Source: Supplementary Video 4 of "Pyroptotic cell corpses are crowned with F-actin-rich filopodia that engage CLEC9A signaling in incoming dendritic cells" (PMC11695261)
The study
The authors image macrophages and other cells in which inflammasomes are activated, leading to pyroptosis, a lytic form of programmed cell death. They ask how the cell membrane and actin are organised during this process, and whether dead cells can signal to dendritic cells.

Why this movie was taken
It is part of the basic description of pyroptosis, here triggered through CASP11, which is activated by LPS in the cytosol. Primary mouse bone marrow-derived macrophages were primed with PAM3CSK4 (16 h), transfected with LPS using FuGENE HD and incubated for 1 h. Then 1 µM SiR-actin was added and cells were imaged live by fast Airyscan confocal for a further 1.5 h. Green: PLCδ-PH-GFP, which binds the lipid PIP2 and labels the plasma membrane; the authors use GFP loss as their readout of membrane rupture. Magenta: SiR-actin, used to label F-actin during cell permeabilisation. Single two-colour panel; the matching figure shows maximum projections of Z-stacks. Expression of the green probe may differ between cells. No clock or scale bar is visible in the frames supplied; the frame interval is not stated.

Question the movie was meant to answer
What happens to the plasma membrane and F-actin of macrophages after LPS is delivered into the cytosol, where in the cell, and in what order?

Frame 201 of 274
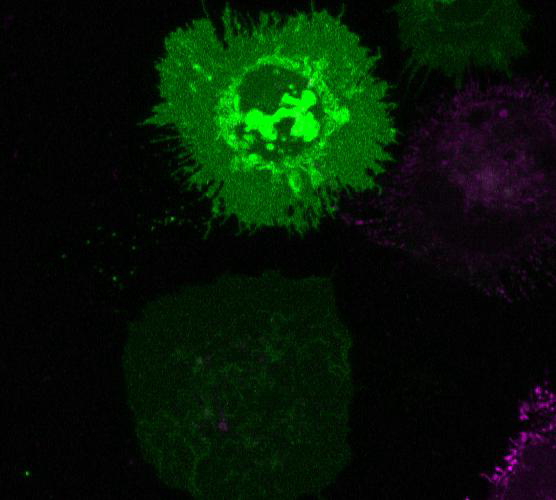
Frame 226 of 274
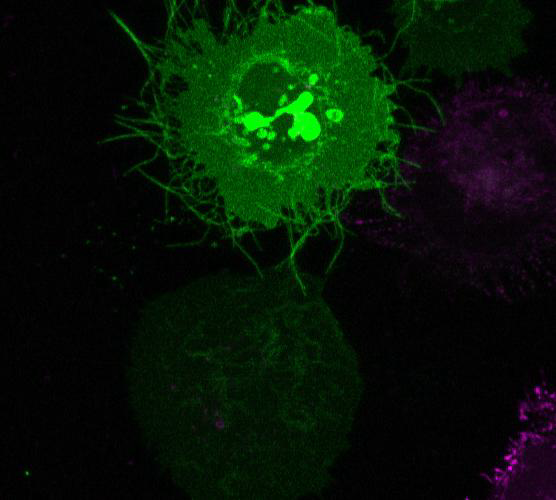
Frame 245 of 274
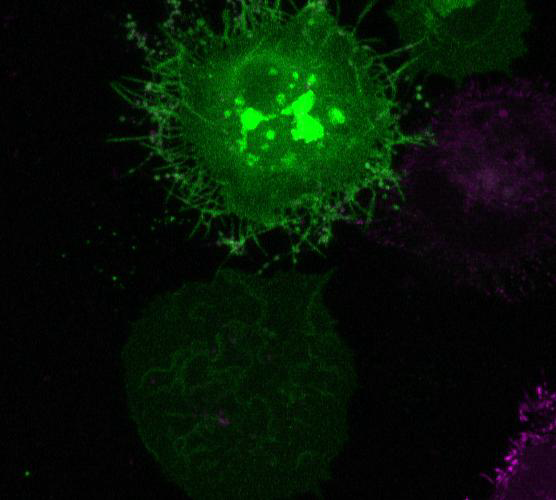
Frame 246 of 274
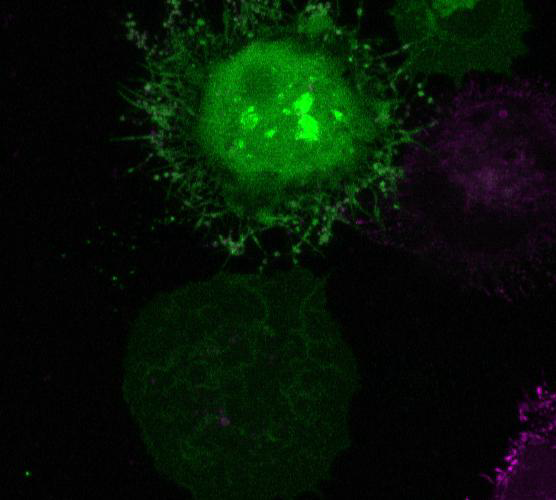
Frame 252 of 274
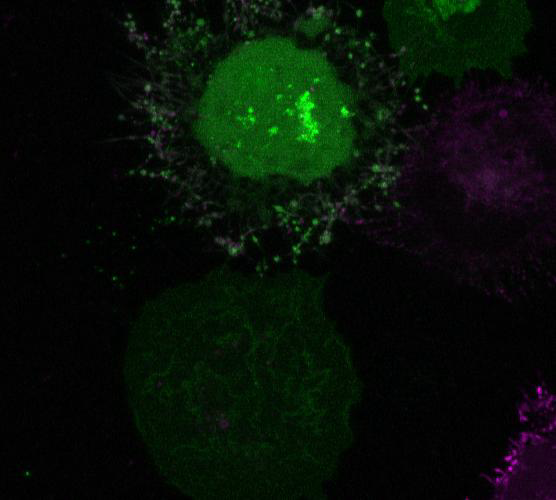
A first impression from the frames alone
The cell grows a crown of long thin processes after ruffling stops and before it leaks reporter. Seen: between frames 203 and 211 short marginal spikes give way to long processes. By 219-226 their tips lie well beyond the old edge and touch the lower cell, while the lamella and body keep PLCδ-PH-GFP. Tips move outward, so retraction alone cannot explain them. Known: pyroptosis is usually described by pores, swelling, blebs and rupture, and calcium entry or Rac failure would be expected to dismantle protrusions. Inference: the failing cell switches from branched, ruffle-type actin to linear bundles as an active step before lysis. Membrane tubulation is possible because F-actin is not reported while the processes grow.

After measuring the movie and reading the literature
Dying macrophage grows thin spikes before bursting
After bacterial lipopolysaccharide is delivered inside it, a macrophage calms its ruffling, grows a crown of long thin spikes and then bursts; this is real in this cell, but it is the main published result of the source paper, and a second dying cell in the same field grew no visible crown.

The bright macrophage does grow a crown of long processes before it bursts, but only 1 of 2 cells followed through rupture in this field does so visibly. The faint right-hand neighbour ruptures at about frames 150-160 with just short marginal spikes that were present at frame 60. Its probe is weak, so thin processes could be missed, yet none appear later with SiR-actin. Two unruptured cells grow no crown.

In the bright cell, green area lying more than 20 px outside the old body rises from about 480 to 6,100 px between frames 205 and 239-241. In the lower sector tips advance from 131 to 184 px between 206 and 228 while the margin barely moves. Debris is stable and no frames repeat. Margin activity has fallen modestly by then (0.098 to 0.059). Body green dims by about a quarter during growth and collapses from 245-246. Short spikes already exist at about 180-196 inside the old footprint, so frame 203 begins extension, not first appearance.

This movie cannot show actin inside the growing processes. The LifeAct movie can: projections appear before GFP loss in 3 of 3 cells scored. They appear just as nuclear SYTOX begins its steep rise, so "before it leaks" holds for GFP but not clearly for small molecules. Nigericin gives the same order in Video 3 (1 of 1). With cytosolic LPS, Video 2 gives 1 faint case of 2.

The best explanation is the authors' own: gasdermin-D pores admit calcium, which drives actin-rich filopodia ahead of NINJ1-dependent rupture. That cause is the paper's evidence, not this movie's. Fig. 2 shows reduced projections in Casp11-/-, Gsdmd-/- and Casp1 C284A cells, loss with EGTA, and no need for NINJ1. This contradicts the first reader's expectation that calcium dismantles protrusions. Retraction fibres may account for early spikes and for some mutant cells, but not for tips moving past the old edge.

Nothing observed is new. The result is the paper's title, and Fig. 1b shows this very cell with panels labelled ruffling, ruffles cease, projections nucleate, projections extend and cell ruptures. What is left is the reader's inferred switch from branched to linear actin. It is untested: no formin, Arp2/3 or Cdc42 perturbation was found, Myosin-X knockdown disrupted the cells, and an actin-polymerisation panel was removed in review. The movies give the order of events, not that mechanism.

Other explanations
1. Retraction fibres. For: spikes at about 180-196 lie in the old footprint and one sector draws back 105 to 96 px, so some may start this way; the neighbour's short spikes look like this. Against: tips move tens of px past the old edge; the paper finds filopodia in suspended cells. As sole cause in the bright cell: 2%.
2. Membrane tubulation without actin. For: SiR-actin hardly reports during growth; red in process pixels rises only 7.4 to 9.0 (frames 206-231) and may be colour bleed or the neighbour. Against: LifeAct-positive projections before GFP loss in Video 1; phalloidin and MYO10. 3%.
3. Drift, focus, bleaching or display. Against: stable debris, continuous directed growth. Under 1%. Bleaching may share in the slow dimming.
4. Ordinary filopodia of primed cells. For: primed cells have a baseline of roughly 20-30 projections. Against: higher after LPS; two unruptured cells here show no crown. 2%.

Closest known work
Nearest: PMC11695261 (source, opened): same cell, same order, same conclusion. Left as new: nothing in the observation; only the untested branched-to-linear switch.
PMC7223366 (opened at 'filopodia' passages): flagellin-challenged bovine macrophages rearrange actin into filopodia, with actin breakdown at pyroptosis; fixed after overnight challenge, no live order.
PMC6294780 (opened at selected passages): live single-cell pyroptosis with swelling, calcium influx and blebs; passages returned mention no filopodia.
PMC4685268 (abstract opening only): caspase-11 and caspase-1 act on cofilin/actin in Legionella infection; different process.

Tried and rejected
First script printed nothing and was replaced. The 99th-percentile distance in a check is dominated by debris and the neighbour, so it is not used. Red-in-process signal rejected as proof of F-actin: bleed-through and neighbour contamination possible. Tip front is a sector maximum and can jump between processes; checked with kymographs and strips. Draft claim that SYTOX enters well before projections in Video 1 withdrawn after measuring the red channel. Video 7 not used as a firm negative.

